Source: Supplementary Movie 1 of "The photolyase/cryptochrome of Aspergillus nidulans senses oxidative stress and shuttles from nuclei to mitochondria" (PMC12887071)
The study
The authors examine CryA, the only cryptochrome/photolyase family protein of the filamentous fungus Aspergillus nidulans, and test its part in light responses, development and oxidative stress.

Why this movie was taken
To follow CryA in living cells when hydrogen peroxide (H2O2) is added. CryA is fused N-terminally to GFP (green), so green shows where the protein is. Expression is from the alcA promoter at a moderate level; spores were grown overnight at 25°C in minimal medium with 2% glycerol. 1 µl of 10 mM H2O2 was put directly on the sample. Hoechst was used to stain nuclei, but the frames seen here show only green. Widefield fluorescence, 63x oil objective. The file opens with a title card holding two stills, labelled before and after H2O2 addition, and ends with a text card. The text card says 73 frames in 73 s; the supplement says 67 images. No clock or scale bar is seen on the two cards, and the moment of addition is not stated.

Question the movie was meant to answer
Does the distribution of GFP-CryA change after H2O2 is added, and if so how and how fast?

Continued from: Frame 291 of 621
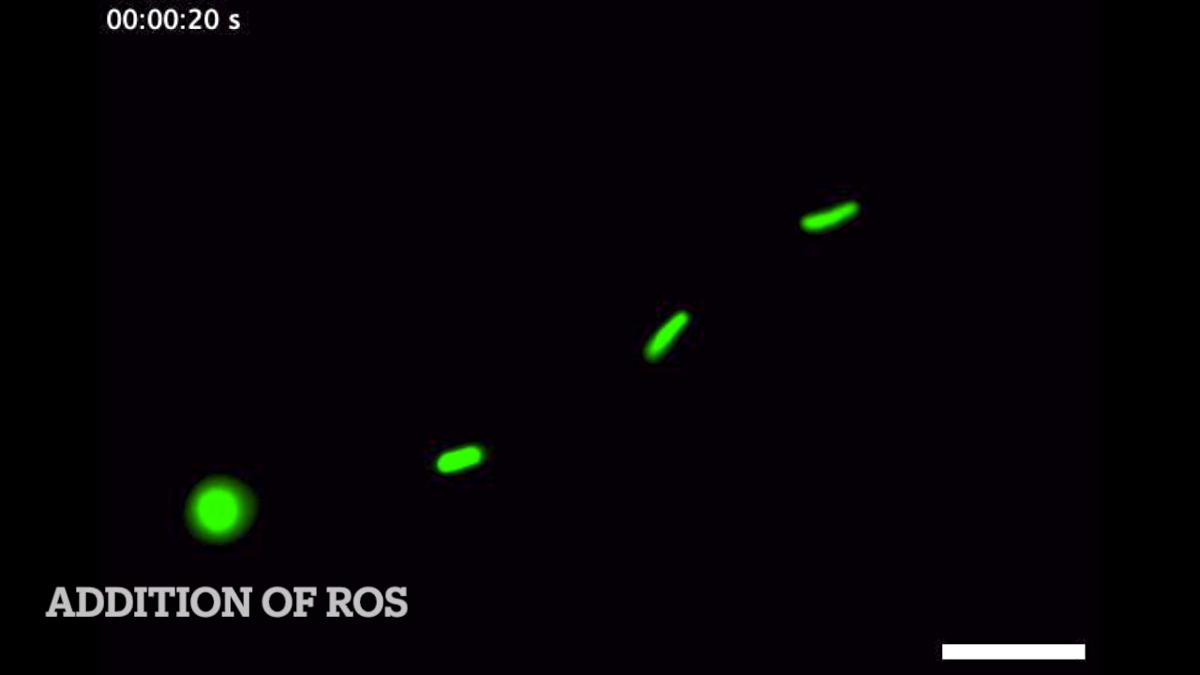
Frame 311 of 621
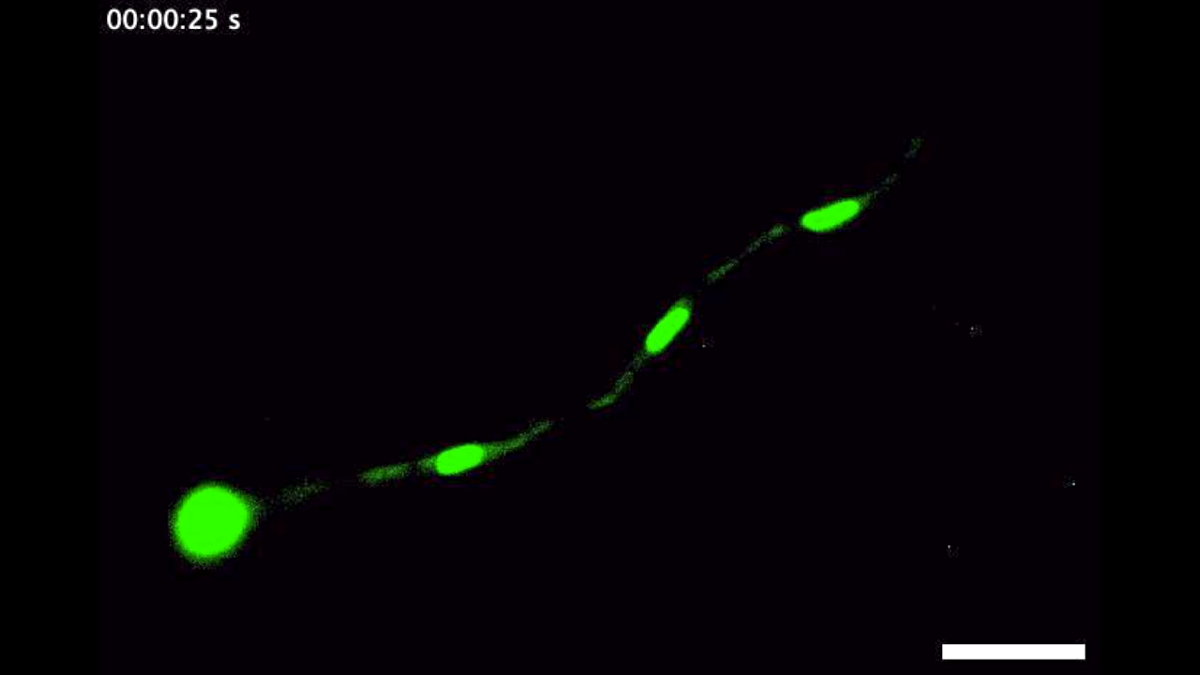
GFP-CryA outside the nuclei gives its first convincing rise about 7–8 s after the addition caption. The threads are hidden at 20–21 s and return at 22–23 s, but that is probably the faint existing pool coming back into the displayed range: at 23 s the nuclei look about as wide as at 19 s and the threads are hardly brighter. At 24 s the nuclei and spore look about as dim as at 20 s or dimmer, yet the threads remain. By 25 s the threads display three to five times more signal than at 18 s, beside nuclei of similar apparent width, and run in broken stretches past the farthest one.

Background speckle and the fully saturated spore show that the 25 s view is stretched, so these multiples are not amounts of protein. But the threads have gained on both the nuclei and the spore, which stretching alone should not do, although refocusing onto thin tubules could add to it.

This is too fast for new synthesis, so existing CryA would have to move, perhaps by nuclear export. The nuclei remain bright. Gaps between some threads and nuclei favour separate tubules, possibly mitochondria; within seconds, CryA binding their surface seems likelier than import.

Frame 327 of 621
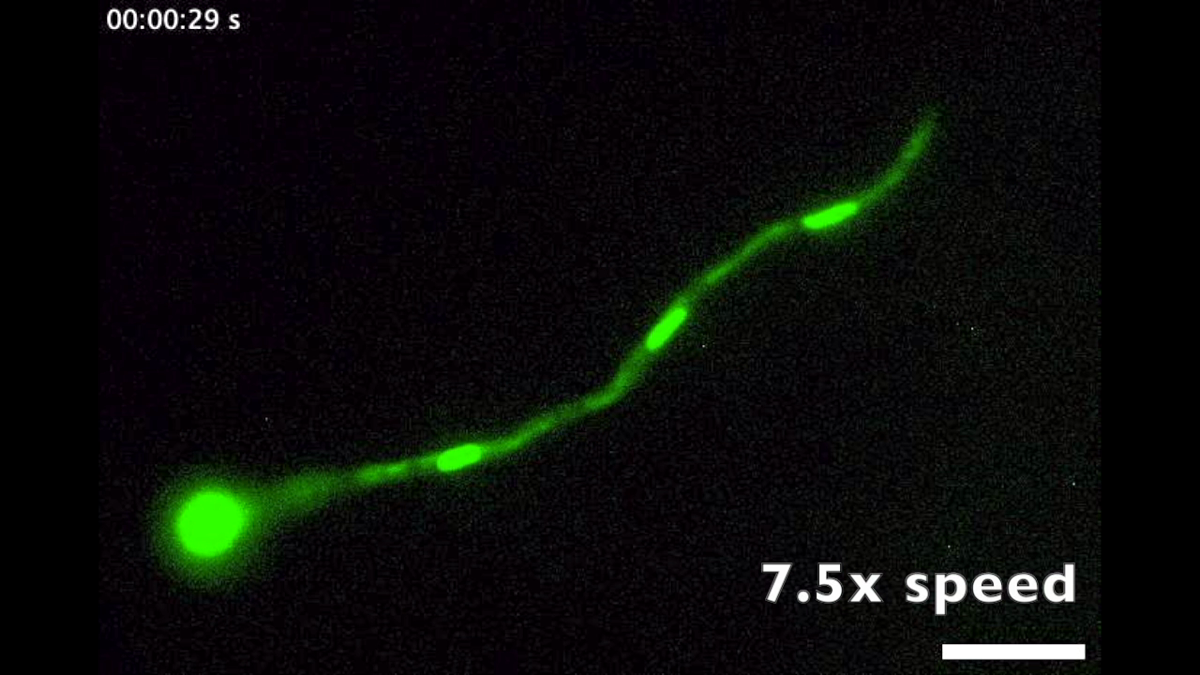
GFP-CryA now occupies far more of the hypha outside the nuclei, about 9–12 s after the addition caption, in what is becoming a sustained response. The broken stretches of 25 s join into a nearly continuous strand from germ-tube neck to beyond the farthest nucleus. The response looks uneven, fullest at 26 s, thinner at 27 s and fuller again by 28–29 s, but that flicker is probably focus or display scaling. The background noise at 29 s shows a lowered black level, which exaggerates the final fill. The better evidence is 27–28 s: the background is still dark and the saturated nuclei and spore core are slightly smaller than at 25 s, yet the strand is more complete.

Brighter threads still run within a dimmer haze, so CryA is probably both in the cytoplasm and on or in a tubular compartment, making my earlier preference for tubules alone too narrow. GFP-CryA is probably too large to leak quickly through intact nuclear pores, so active export, perhaps with reduced re-import, is likelier if nuclei are the source. They remain bright, so emptying is not shown.

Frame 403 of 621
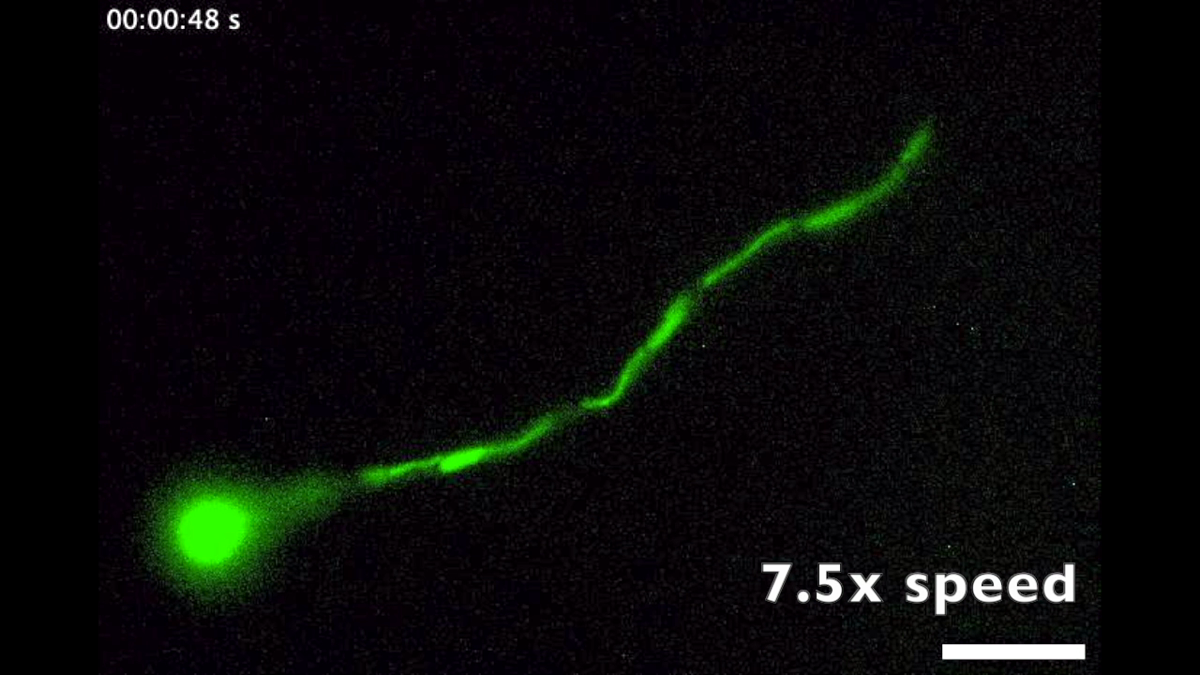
The nuclei now appear to be losing GFP-CryA, the first good sign that they supply the extranuclear pool. At 32 s, all three still stand out clearly from the threads. From 35 s they lose contrast gradually, and by 48 s, about 31 s after the addition caption, the farthest is barely brighter than the threads, the middle one has lost most of its solid core, and only the nearest keeps a compact bright one.

Background noise is similar at 29 and 48 s, yet the nuclei dim while the threads hold or gain signal. Uniform bleaching or display scaling should not do that, though a depth change could favour threads over nuclei. Saturation may also have hidden earlier loss. Net export, perhaps with blocked re-import, is therefore probable.

The strand is also narrower and sharper than at 29 s, with recurring gaps on either side of the middle nucleus. This favours a tubular compartment, possibly mitochondria, and weakens my case for a substantial cytoplasmic haze, which was probably partly blur.

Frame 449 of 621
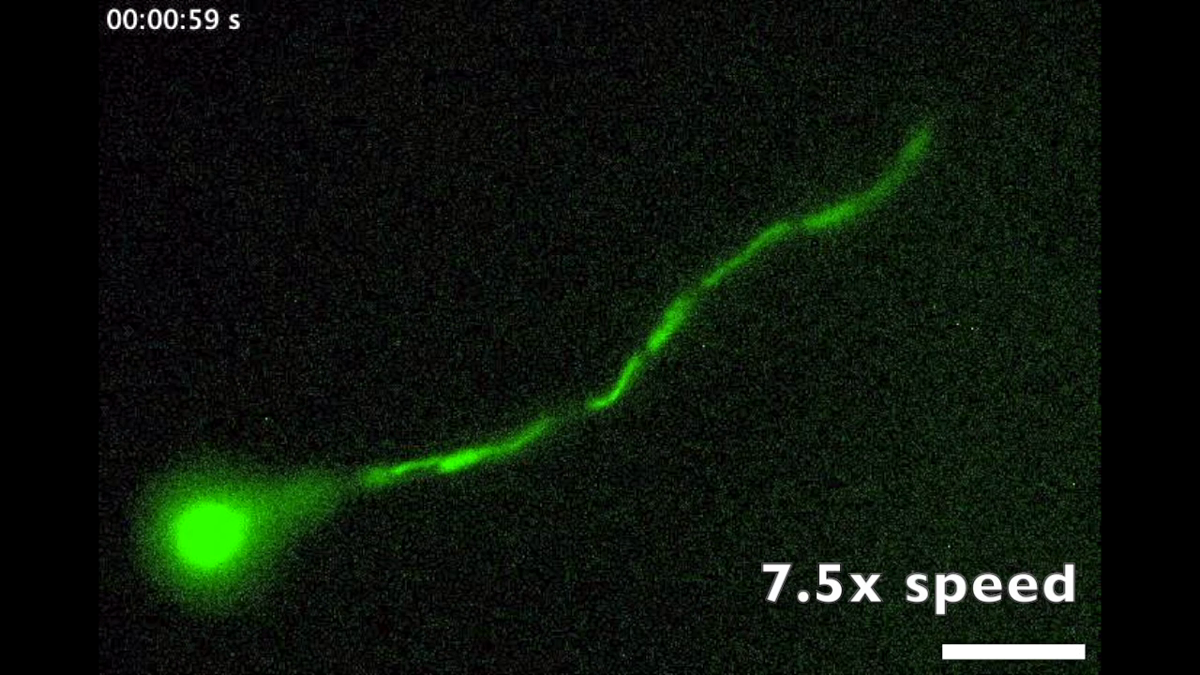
GFP-CryA has settled into its new distribution, with threads still running along the hypha about 42 s after the addition caption. Focus and layout have stayed nearly constant for 11 s, so this is a sustained redistribution rather than a passing focus effect.

The middle nucleus continues to lose contrast and by 59 s is no brighter than the thread on its spore side, which fits further net loss of CryA. The nearest nucleus, the last with a compact bright core at 48 s, has dimmed to a streaky swelling, but it is still about one and a half to two times as bright as its threads, which have faded too. The threads lose roughly 15–20% along most of their length over the interval, probably through bleaching or oxidative or acid quenching of GFP. The brighter background at 57–59 s adds little to this, because the threads keep most of their signal above it; it is probably display scaling.

A narrow break gradually becomes clearer on the spore side of the middle nucleus, favouring discrete tubules over one continuous sheet of cytoplasm. Early mitochondrial fragmentation is possible, but in other work constrictions became evident about 15 min into H2O2 treatment (PMC9410301), so dimming of a thin link is at least as likely. The neck remains hazy without a resolved thread, probably because that part lies out of focus.

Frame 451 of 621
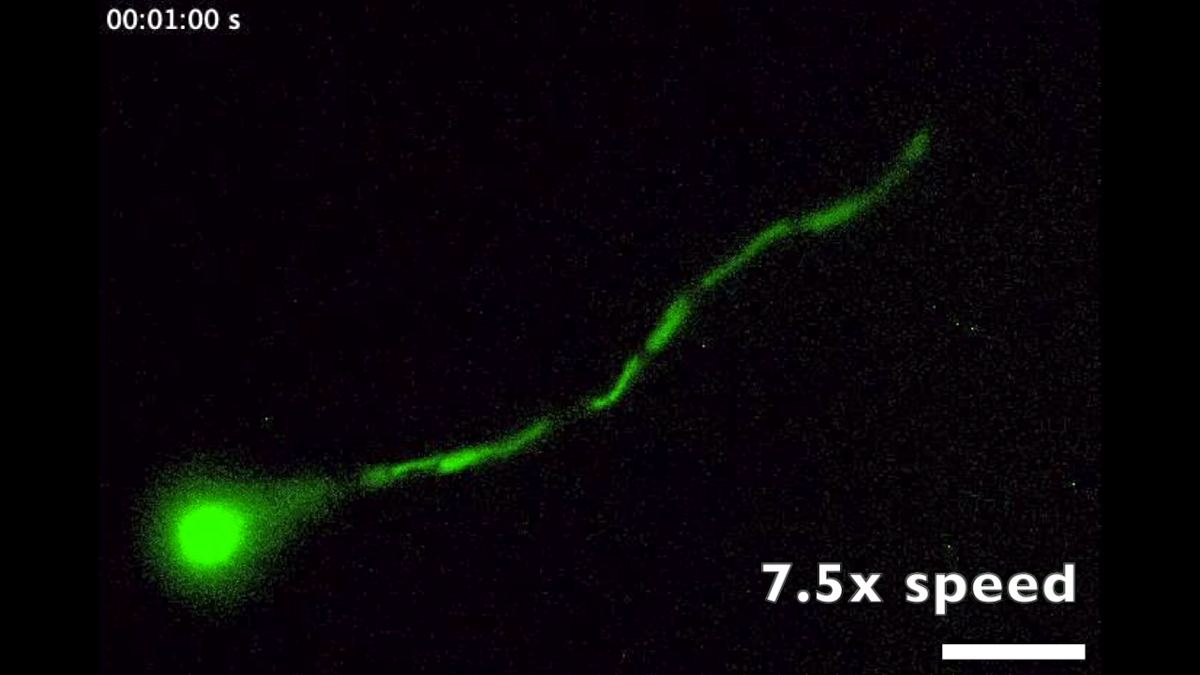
GFP-CryA keeps its new distribution, with no visible movement in this second, about 43 s after the addition caption. The threads, their breaks and the slight swellings where the nuclei lay are all in the same places.

The background turns almost black between 59 and 60 s while the threads, spore rim and far end dim together, which fits a raised black level rather than sudden loss of CryA or quenching of GFP. A slower loss is still real: against the similarly dark background of 50 s, most of the strand is now about 13–30% dimmer, least so beside the middle nucleus. Bleaching or gradual quenching would explain that.

The threads survive the darker setting, so they are not a product of stretched contrast. The breaks on either side of the middle nucleus also persist, which supports discrete tubules, though not yet mitochondrial fragmentation. The nearest nucleus is still among the brightest parts of the strand, so some CryA may remain there, or a thread may overlie it.

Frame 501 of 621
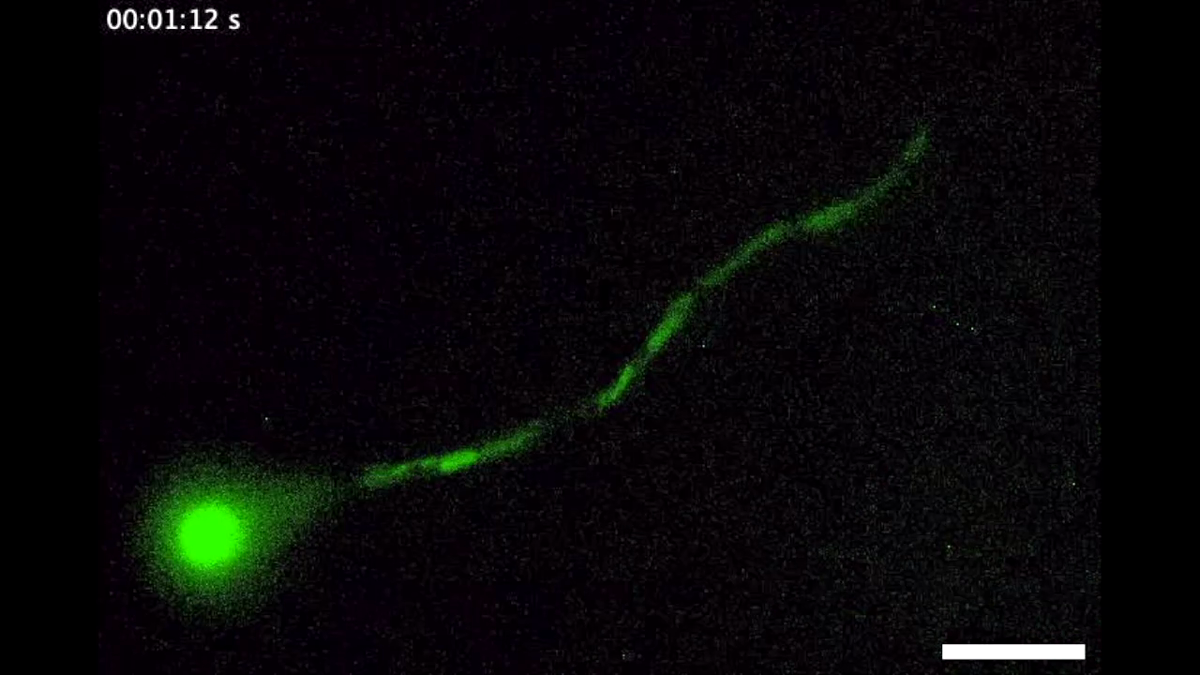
GFP-CryA keeps its post-H2O2 distribution to 72 s, about 55 s after the addition caption, with no sign of returning to the nuclei. The threads hold their course along the hypha, so the redistribution outlasts the fluctuations in focus and display scaling. The farthest nuclear site remains a modest swelling and the middle one is about as bright as its thread, while the nearest keeps a compact spot about twice as bright as its threads.

The threads fade by about 30% between 60 and 72 s, almost all of it after a brighter moment at 66 s and along most of the strand rather than at one end. By 72 s the background is no darker than at 60 s and the spore core is about as large, so a raised black level does not explain this well. Slow bleaching, quenching of GFP or a small depth change is likelier; saturation could hide similar loss in the spore. The bright spot at the nearest nucleus is probably residual CryA or an overlapping thread, and its greater prominence need not mean re-import.

The break on the spore side of the middle nucleus persists, with a faint link across it that varies from second to second. It neither widens nor closes, so it fits neighbouring tubules or a thin stretch of one better than progressive mitochondrial fragmentation. Their identity needs a mitochondrial marker.

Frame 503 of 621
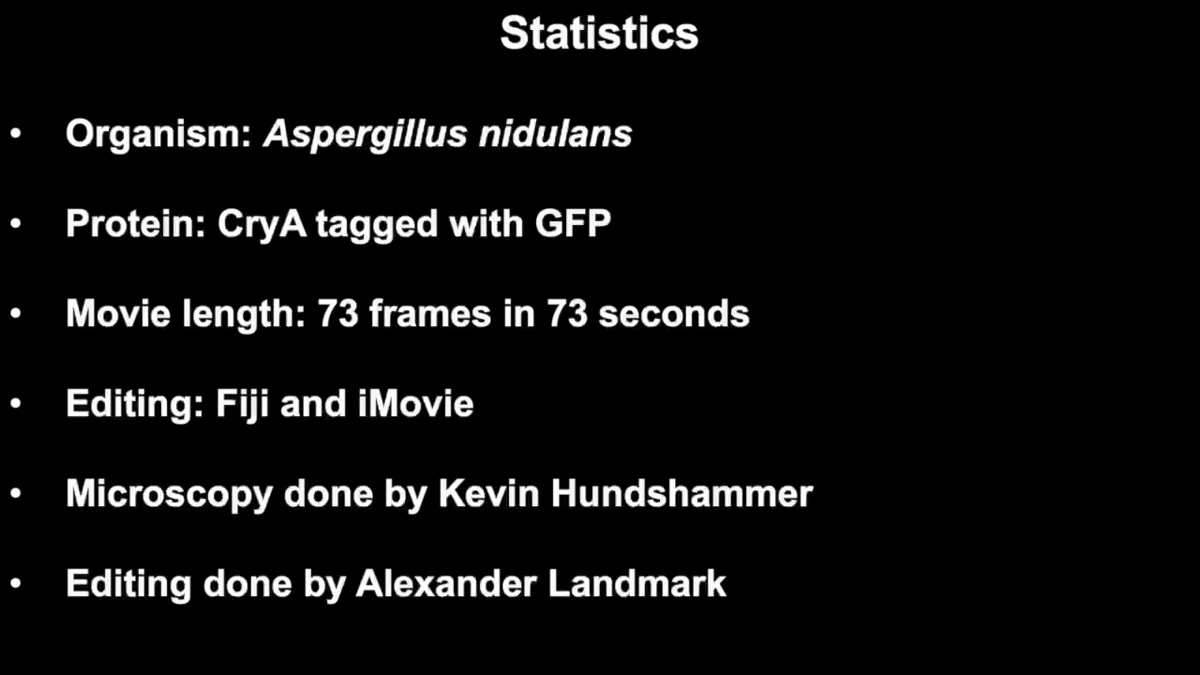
The germling is no longer being observed: the recording ends at 72 s, about 55 s after the addition caption, and a text card follows. Whether CryA would return to the nuclei once H2O2 is broken down remains unknown. The card's 73 frames in 73 s match a clock running from 0 to 72 s, supporting one image per second and the delays read from it.

Over the whole recording, CryA probably shifts from mainly nuclear to largely extranuclear, with threads rising above a small existing pool about 7–8 s after the caption and nuclei losing contrast by about 31 s. Such speed fits movement of existing protein, not new synthesis.

CryA binds flavin, so the blue light used to excite GFP could itself affect it. Its mainly nuclear pattern through the first 20 s argues against light alone, but cumulative exposure or the mechanical jolt remains possible. One germling without a mock-addition control cannot separate these.

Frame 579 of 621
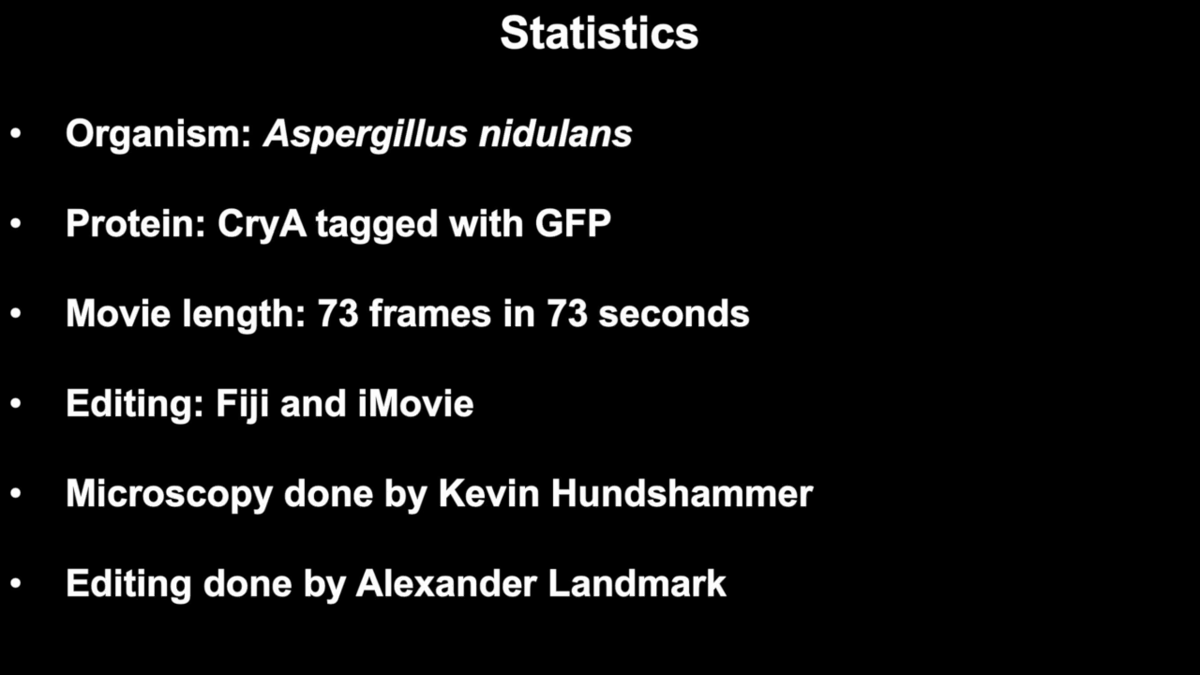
The germling is out of view throughout this interval, because the text card does not change. It therefore adds nothing about whether GFP-CryA stays in the threads or returns to the nuclei after 72 s, and the card names no organelle for the threads.

The delay I gave needs a wider range: the threads begin to gain on the nuclei at 24–25 s, about 7–8 s after the caption, but if the jolt at 14–15 s was the drop landing, CryA took about 9–11 s to respond. Either delay still fits movement of existing protein, and the local H2O2 dose is unknown. Whether CryA itself is oxidised, or instead responds to a change in nuclear transport or in the cell's general condition, cannot be told from its location alone.

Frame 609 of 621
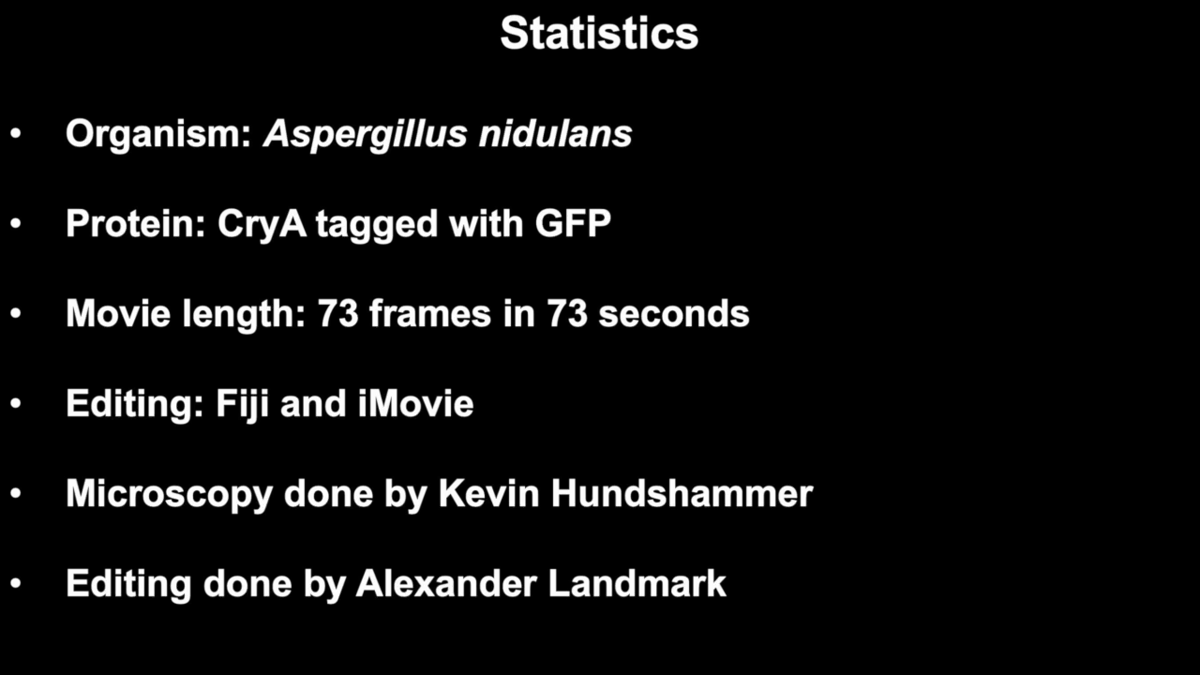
The germling is not shown in this interval: the text card is unchanged, so it adds nothing about how long CryA stays outside the nuclei.

One alternative I had not raised is mitosis. In other work, *A. nidulans* partly dismantles its nuclear pores during mitosis, so that a nuclear-targeted fluorescent protein disperses through the cell, normally from all the nuclei of a germling together (PMC4492595). That could also empty nuclei of CryA without active export. It fits poorly here, because the threads strengthen from 24–25 s, before the nuclei clearly lose contrast from 35 s, and the protein ends up mainly in discrete threads, not a lasting haze. Stress-induced leakiness of the pores remains possible, though, so my preference for active export should be held loosely. A nuclear-targeted GFP without CryA, given the same H2O2, would show whether the response is specific to CryA.

